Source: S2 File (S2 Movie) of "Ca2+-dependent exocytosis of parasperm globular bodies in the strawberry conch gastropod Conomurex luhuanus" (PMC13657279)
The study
This marine snail makes fertilizing eusperm and non-fertilizing parasperm. The authors dilute sperm from the male duct into artificial seawater, vary ions or add drugs, and examine the parasperm's globular bodies and the motility of its undulating membranes.

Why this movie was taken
It is part of the description of how mature parasperm move. After an opening title card, one parasperm is shown in a single panel, unlabelled, in grey. The methods give differential interference contrast with a high-speed camera for this type of recording. Globular bodies appear as glossy spheres in the cell body; the undulating membranes, built from many axonemes, run along its two sides. The medium and the time since dilution are not stated for this file; standard artificial seawater is likely. Recorded at 200 fps (5 ms per recorded frame), played at 0.15x; a clock in ms is printed at top right. Scale bar 50 µm.

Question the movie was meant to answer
How do the undulating membranes move, in which direction along the cell do any waves travel, and does the cell change position?

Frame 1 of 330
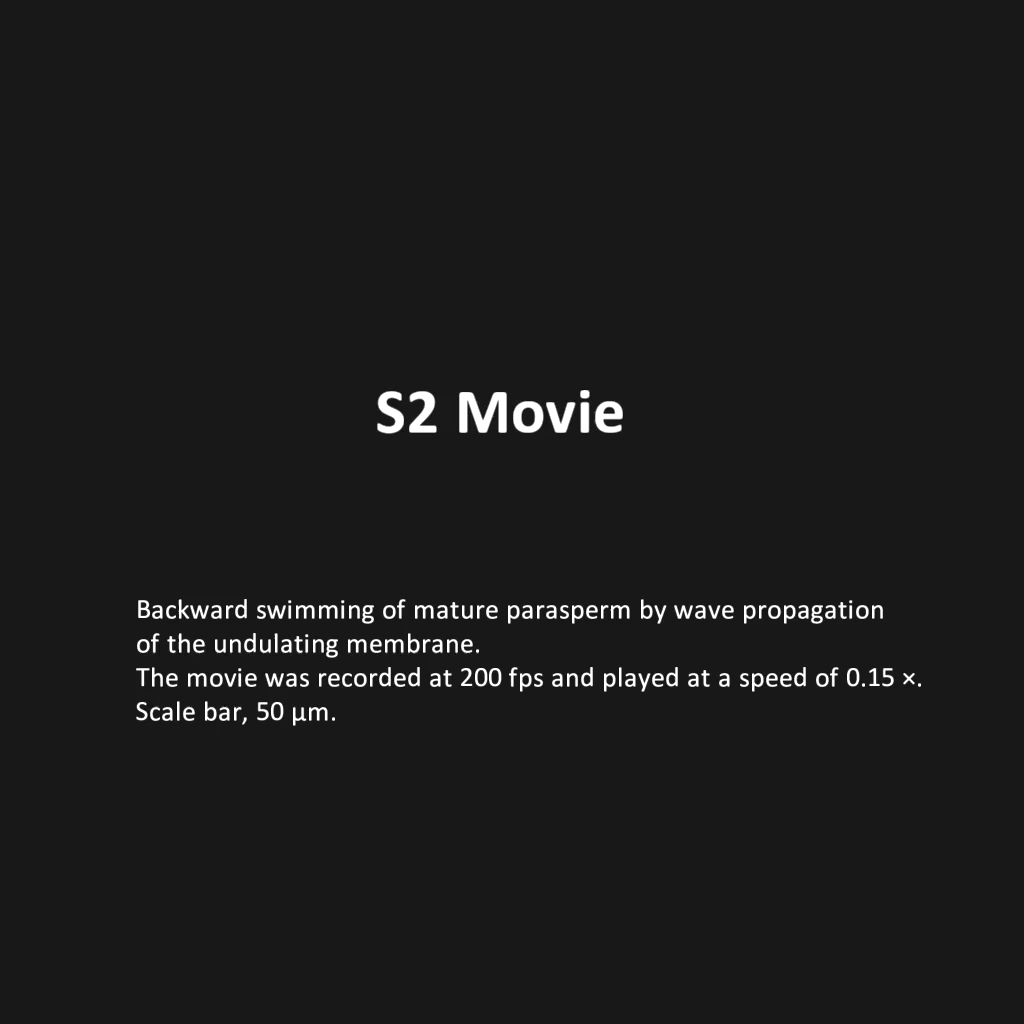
The strawberry conch makes two kinds of sperm: slender eusperm that fertilize eggs, and large parasperm that cannot. A parasperm is essentially a motile cell packed with globular bodies, probably secretory or nutritive stores, and flanked on each side by an undulating membrane containing many axonemes. In axonemes generally, dynein motors powered by ATP slide neighbouring microtubule doublets, and structural restraints turn that sliding into bending. If many axonemes bend in sequence, probably coupled mechanically or through the surrounding fluid, the membrane can carry a travelling wave. At this scale viscosity dominates, so thrust lasts only while the wave runs, and a smooth membrane normally pushes its cell opposite to the wave's direction. Reversing the wave could therefore reverse swimming without the cell turning round.

The recording, at 5 ms per frame, can test this by comparing wave direction along both sides with any displacement of the body. No cell is visible yet, so its state cannot be judged. The title card gives only the authors' reading, backward swimming by wave propagation; which end leads, which way the waves run and whether the two membranes beat together remain to be seen.

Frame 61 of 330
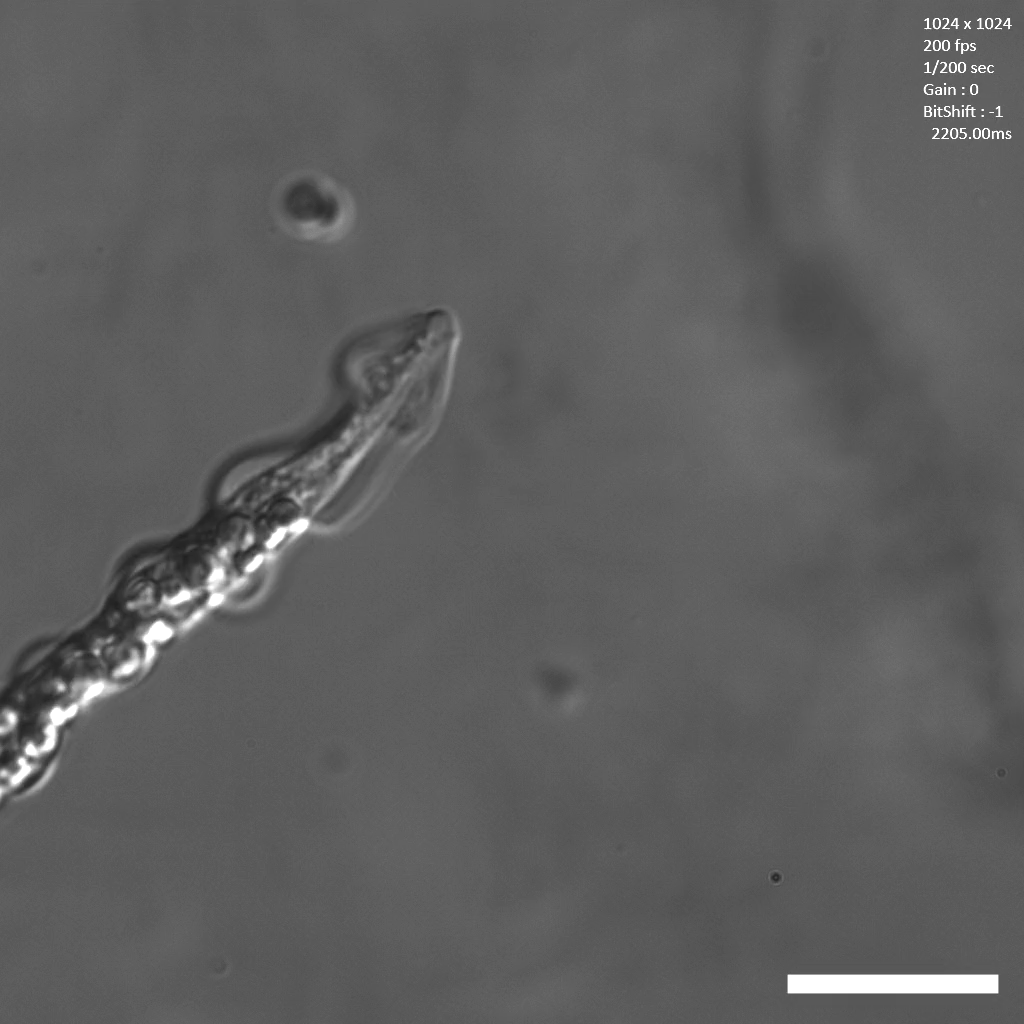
The parasperm's undulating membranes hold several bends at once along both flanks, the form expected of waves rather than one flap moving as a whole. On one flank the crests repeat roughly every 30–40 µm. The other is less regular, with a long loop beside the tip and a short one further along, so the two membranes do not appear to be mirror images. Many axonemes bending at staggered phases would probably produce this, but one frame cannot show that the bends travel, or which way.

Globular bodies pack the thicker cell body, still distinct and glossy, so there is no sign here of wholesale discharge. They give way to fine granular cytoplasm in the last 50 µm or so, where the cell tapers to a flattened, globule-free tip and the membranes flare over a granular central strand. Earlier work on this species defines such a flattened, streaked end, where the two membranes join, as the posterior, and the rounded end packed with globular bodies as the anterior (PMC9271582). This tip is therefore probably the posterior. About 150 µm of the cell is in view, the other end lies outside, and whether the cell swims cannot yet be seen.

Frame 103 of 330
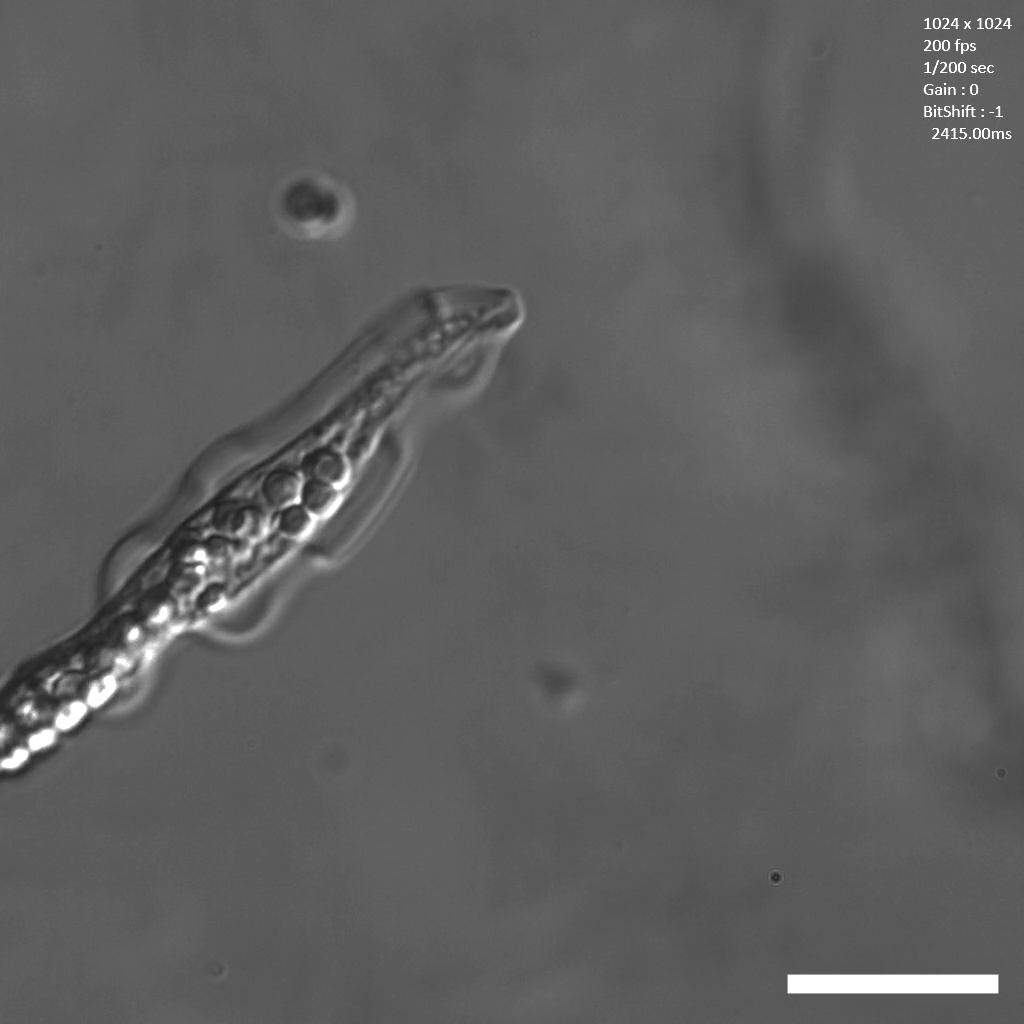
The parasperm is swimming tip-first on waves its undulating membranes send back from that tip. Bends form beside the tip and run toward the globule-packed region on both flanks, at roughly 600 µm/s past the surrounding fluid and about 21 beats per second, so some four beats pass in 210 ms. Tip and foremost globular bodies advance together by 14–15 µm, near 70 µm/s, while nearby particles stay put, so this is translation rather than stretching or drift of the medium.

Waves and cell therefore move in opposite directions, as the viscous rule in my first note predicts for smooth transverse bending; no cilium-like stroke is needed. Since the leading tip has the form of the posterior end, this is swimming backward.

The cell also seems to be rolling. Across mid-body the outline of the two membranes widens from about 25 to 37 µm while crests there become shallower, and globular bodies hidden along one side come into view. Membranes turning from oblique to face-on explain all three, because ripples out of the membrane's plane would then barely show in profile. The globular bodies remain intact.

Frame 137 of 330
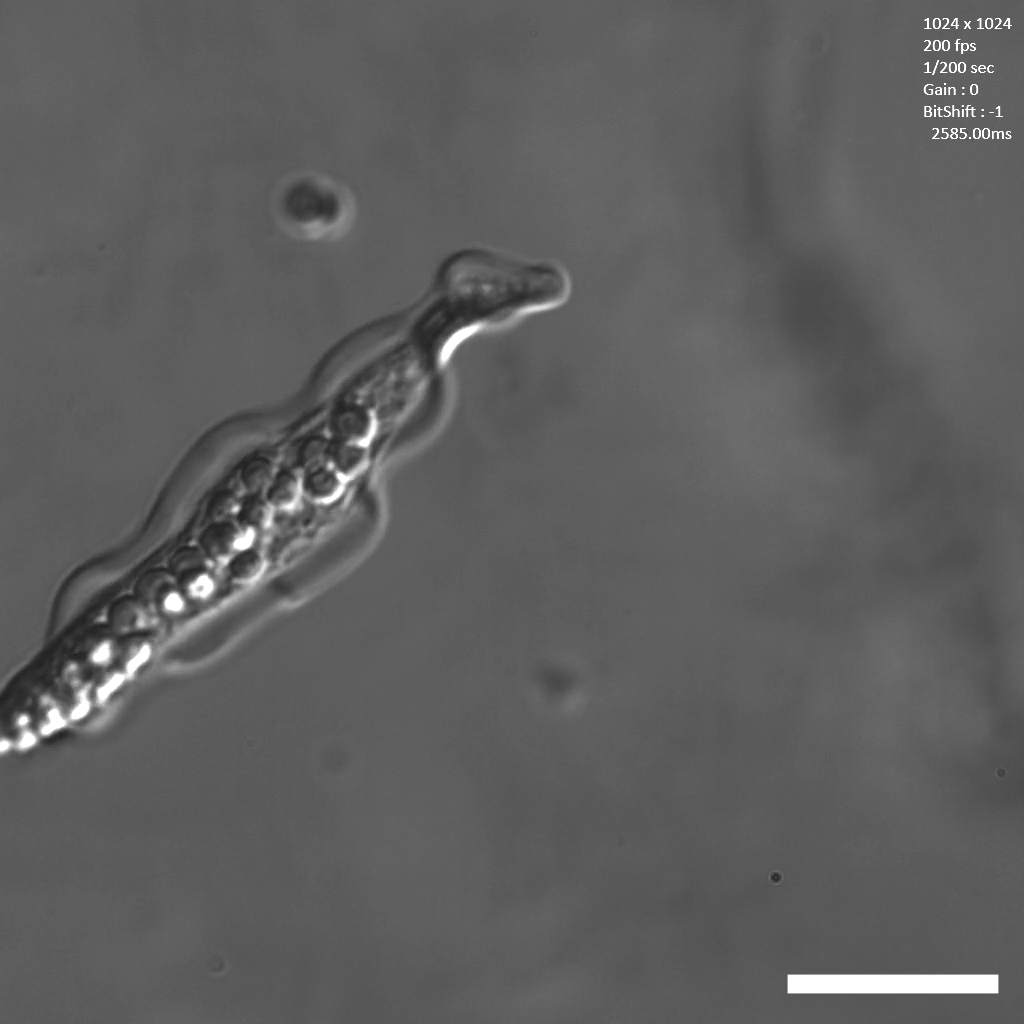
The parasperm keeps swimming tip-first, driven by undulating-membrane waves running away from that tip. One bend stays in view for all 170 ms and slides about 120 µm along the cell, roughly 640 µm/s past the fluid, without stopping or reversing. Both flanks beat 21–22 times per second, with crests some 33 µm apart on the globule-packed stretch.

Tip and foremost globular bodies each advance about 12 µm in 170 ms, still near 70 µm/s. The waves thus outrun the cell about ninefold, as expected where viscous fluid slips past each bend.

Rolling continues, and it does not reach all parts of the cell together. The outline over the foremost globular bodies has reached its widest and begins to narrow, while mid-body is only now approaching its full width, near 44 µm, and the rear is still widening. The membranes probably wind around the cell, so successive stretches turn face-on in order from the leading end. The globular bodies stay intact, and the thin tip curves more to one side, probably because rolling brings a bend in this flexible, globule-poor end into profile.

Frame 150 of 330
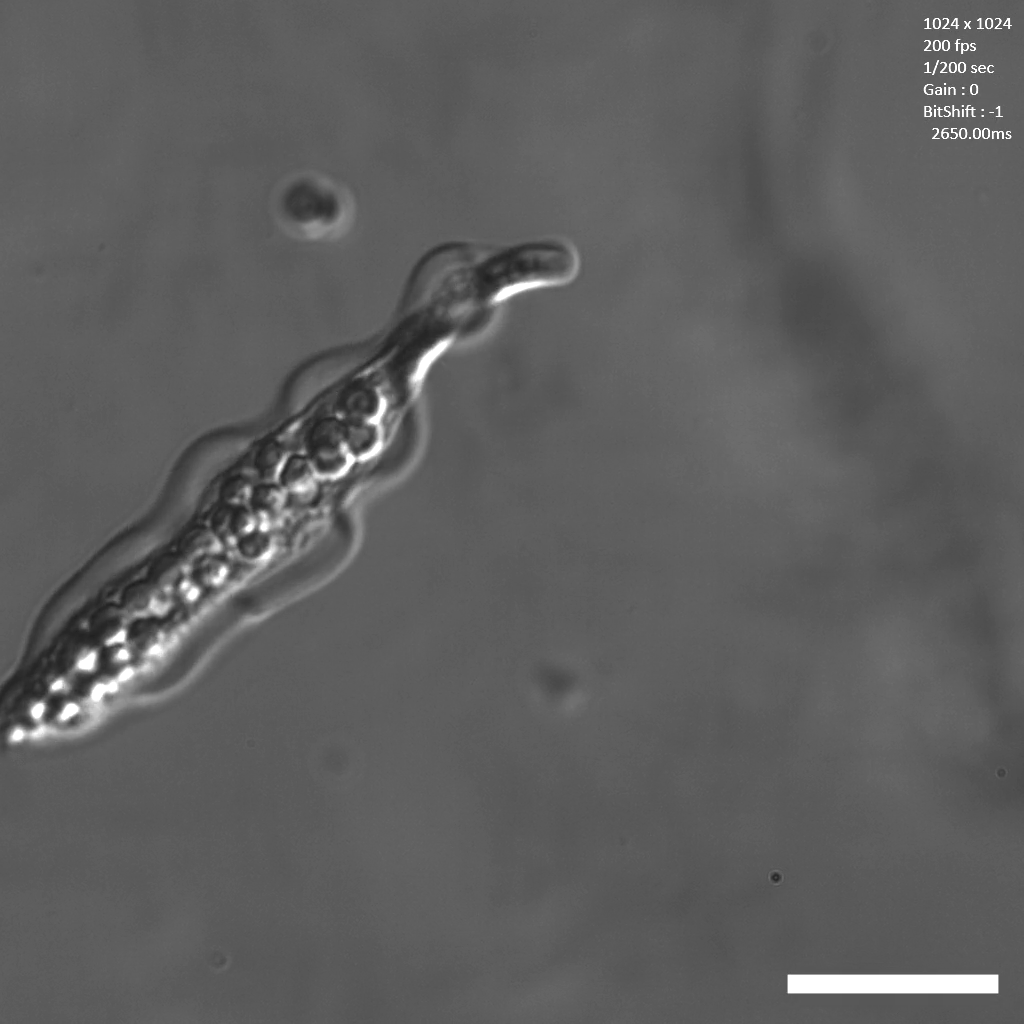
The undulating membranes carry waves from the leading tip back along the cell, while the parasperm moves tip-first. One notch on the globule-packed flank can be followed in steps of 10–15 ms. It slides about 28 µm away from the tip in 45 ms, where the next notch replaces it, giving roughly 22 beats/s and 600 µm/s past the surrounding fluid. Crests on the opposite membrane travel the same way.

Over that beat, tip and foremost globular bodies both advance about 3 µm, near 70 µm/s, so most wave motion is lost as slip.

The narrow tip stays curved to the same side through the whole beat, with only a small flexing that moves rearward on top. This looks like a standing bend of the globule-poor end brought into profile by rolling, with a minor share from membrane force. At mid-body, where the outline is near its widest, crests look low and stretched. The membrane there is probably almost face-on, so its ripple, mostly out of its own plane, hardly shows in outline; the beat need not be weaker. The globular bodies remain intact.

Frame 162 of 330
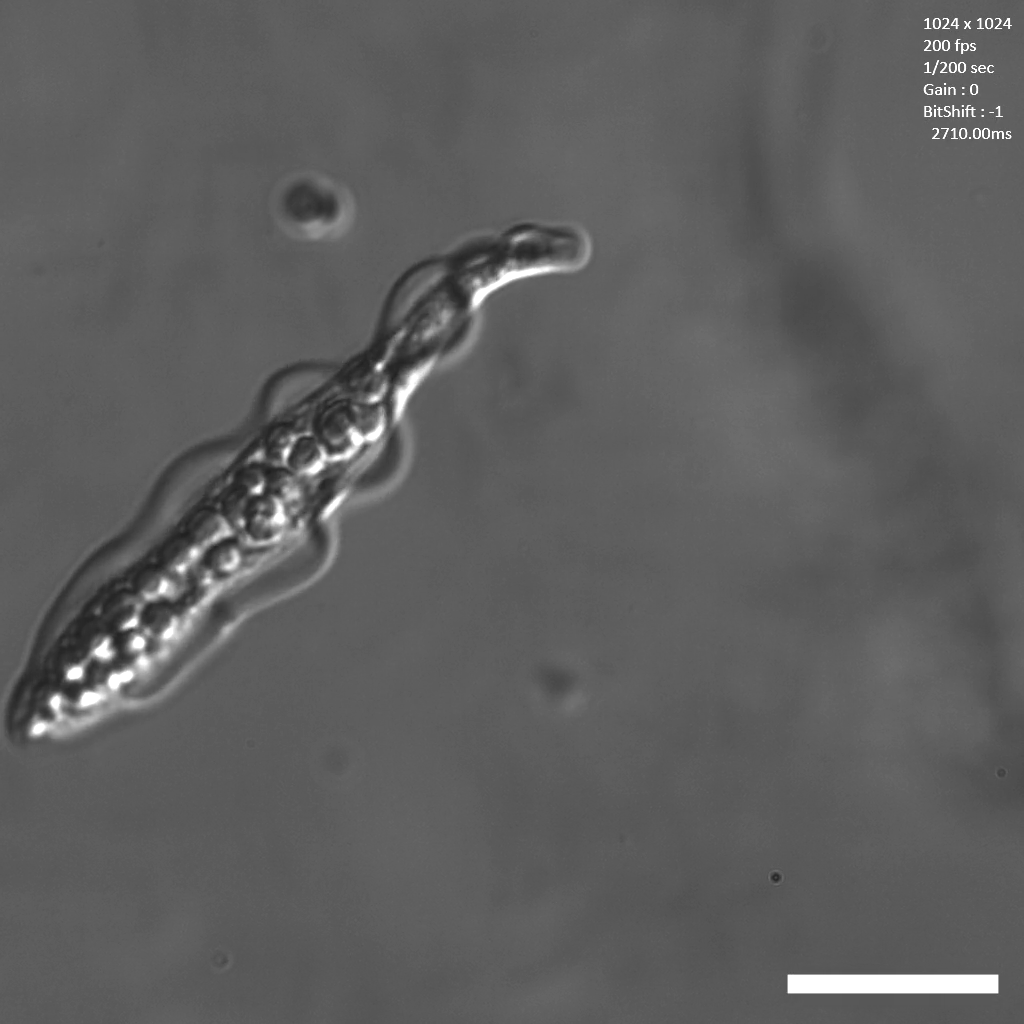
The parasperm keeps swimming tip-first on waves its undulating membranes start close to the leading tip. There a low bend rises on one flank, swells as it slides back onto the neck, and is followed by another about one beat later. This extends my earlier reading of the waves to their place of origin. Along the globule-packed flank, one notch runs about 25 µm rearward in 40 ms, again near 600 µm/s, so the axonemes hold a steady beat of about 20–22 per second.

Foremost globular bodies and tip advance roughly 4–5 µm in 60 ms, again about 70–80 µm/s. Bends on both flanks travel the same way, but their spacing differs, so the membranes are probably not locked together.

The trailing end now appears to be in view, packed with globular bodies as expected of the anterior, making the cell about 180 µm long. Earlier work found that the axonemes grow from centrioles at the anterior and extend toward the posterior (PMC9271582). If so, these waves begin near the axonemes' far ends, unlike most sperm flagella, where bends start at the base. The globular bodies stay intact, while the outline over the foremost ones narrows from about 31 to 28 µm, consistent with continued rolling.

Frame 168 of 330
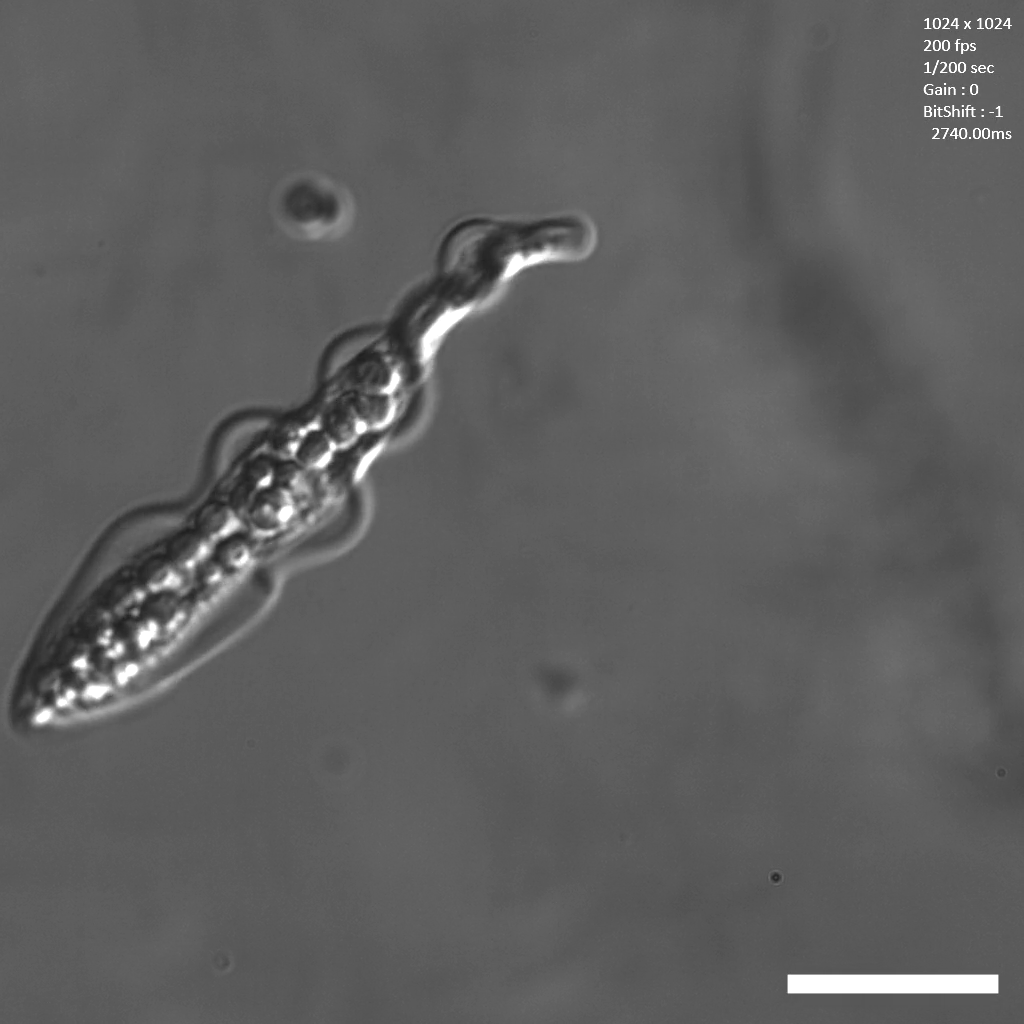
The parasperm keeps swimming tip-first, its two undulating membranes carrying waves rearward at nearly the same rate. Over these 30 ms, crests on both flanks slide about 19 µm past the fluid, near 630 µm/s, at 20–21 beats per second. On one flank they lie somewhat closer together, about 30 against 35 µm, but with speed and beat so alike this probably reflects the angle from which each membrane is seen more than a different wave. Crests on the two flanks sit almost opposite each other over the foremost globular bodies and fall about a quarter-beat out of step toward the rear. A shared rhythm on membranes that wind around the cell could give this, as could slightly different timing.

The low bend near the tip swells into a full loop as it travels, so axonemes probably keep adding bending force. The last indentation on one flank flattens near the trailing end, where the membrane perhaps bends less strongly or is seen more nearly face-on. Globular bodies and trailing end move about 2–3 µm with the cell, confirming whole-cell translation.

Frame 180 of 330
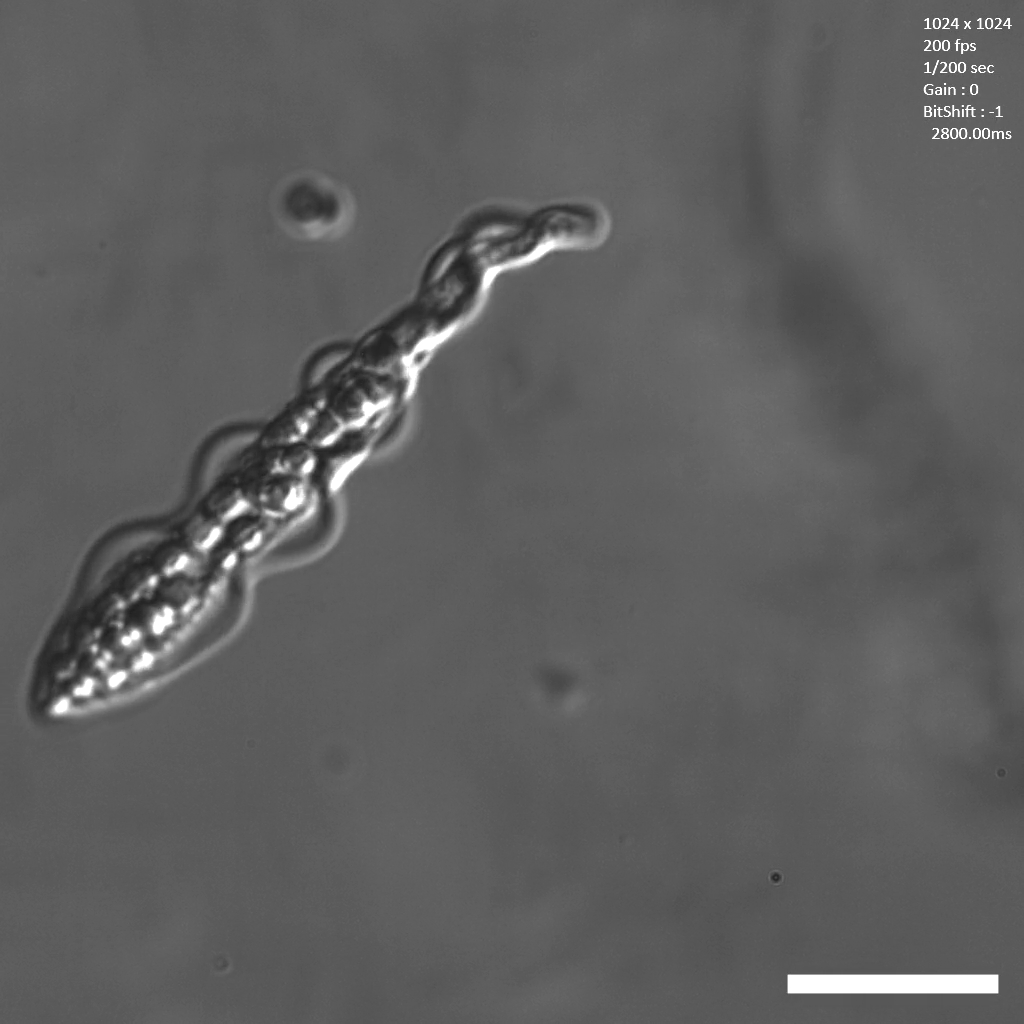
The two undulating membranes complete slightly more than one beat over these 60 ms, and their combined pattern nearly repeats. After 40–50 ms, loops and notches on both flanks return to almost the same places relative to the cell, giving about 20–22 beats per second. One matching cycle suggests a shared rhythm, though it does not prove coupling.

Each bend enters the neck as a small loop and slides rearward across it, giving the neck a briefly braided look. The cell continues to roll: the outline narrows along its whole length, to only 22–23 µm over the foremost globular bodies, so the membranes at this end are turning edge-on. Loops that earlier stood out beside the neck now pass over and under it, which probably makes the braid.

The foremost globular bodies become obscured and then clear again with the beat, so passing membrane adds a fast flicker to the slower rearrangement that rolling causes. The tip and trailing end advance about 4–5 µm together, so swimming continues near 75–80 µm/s, with globular bodies intact.

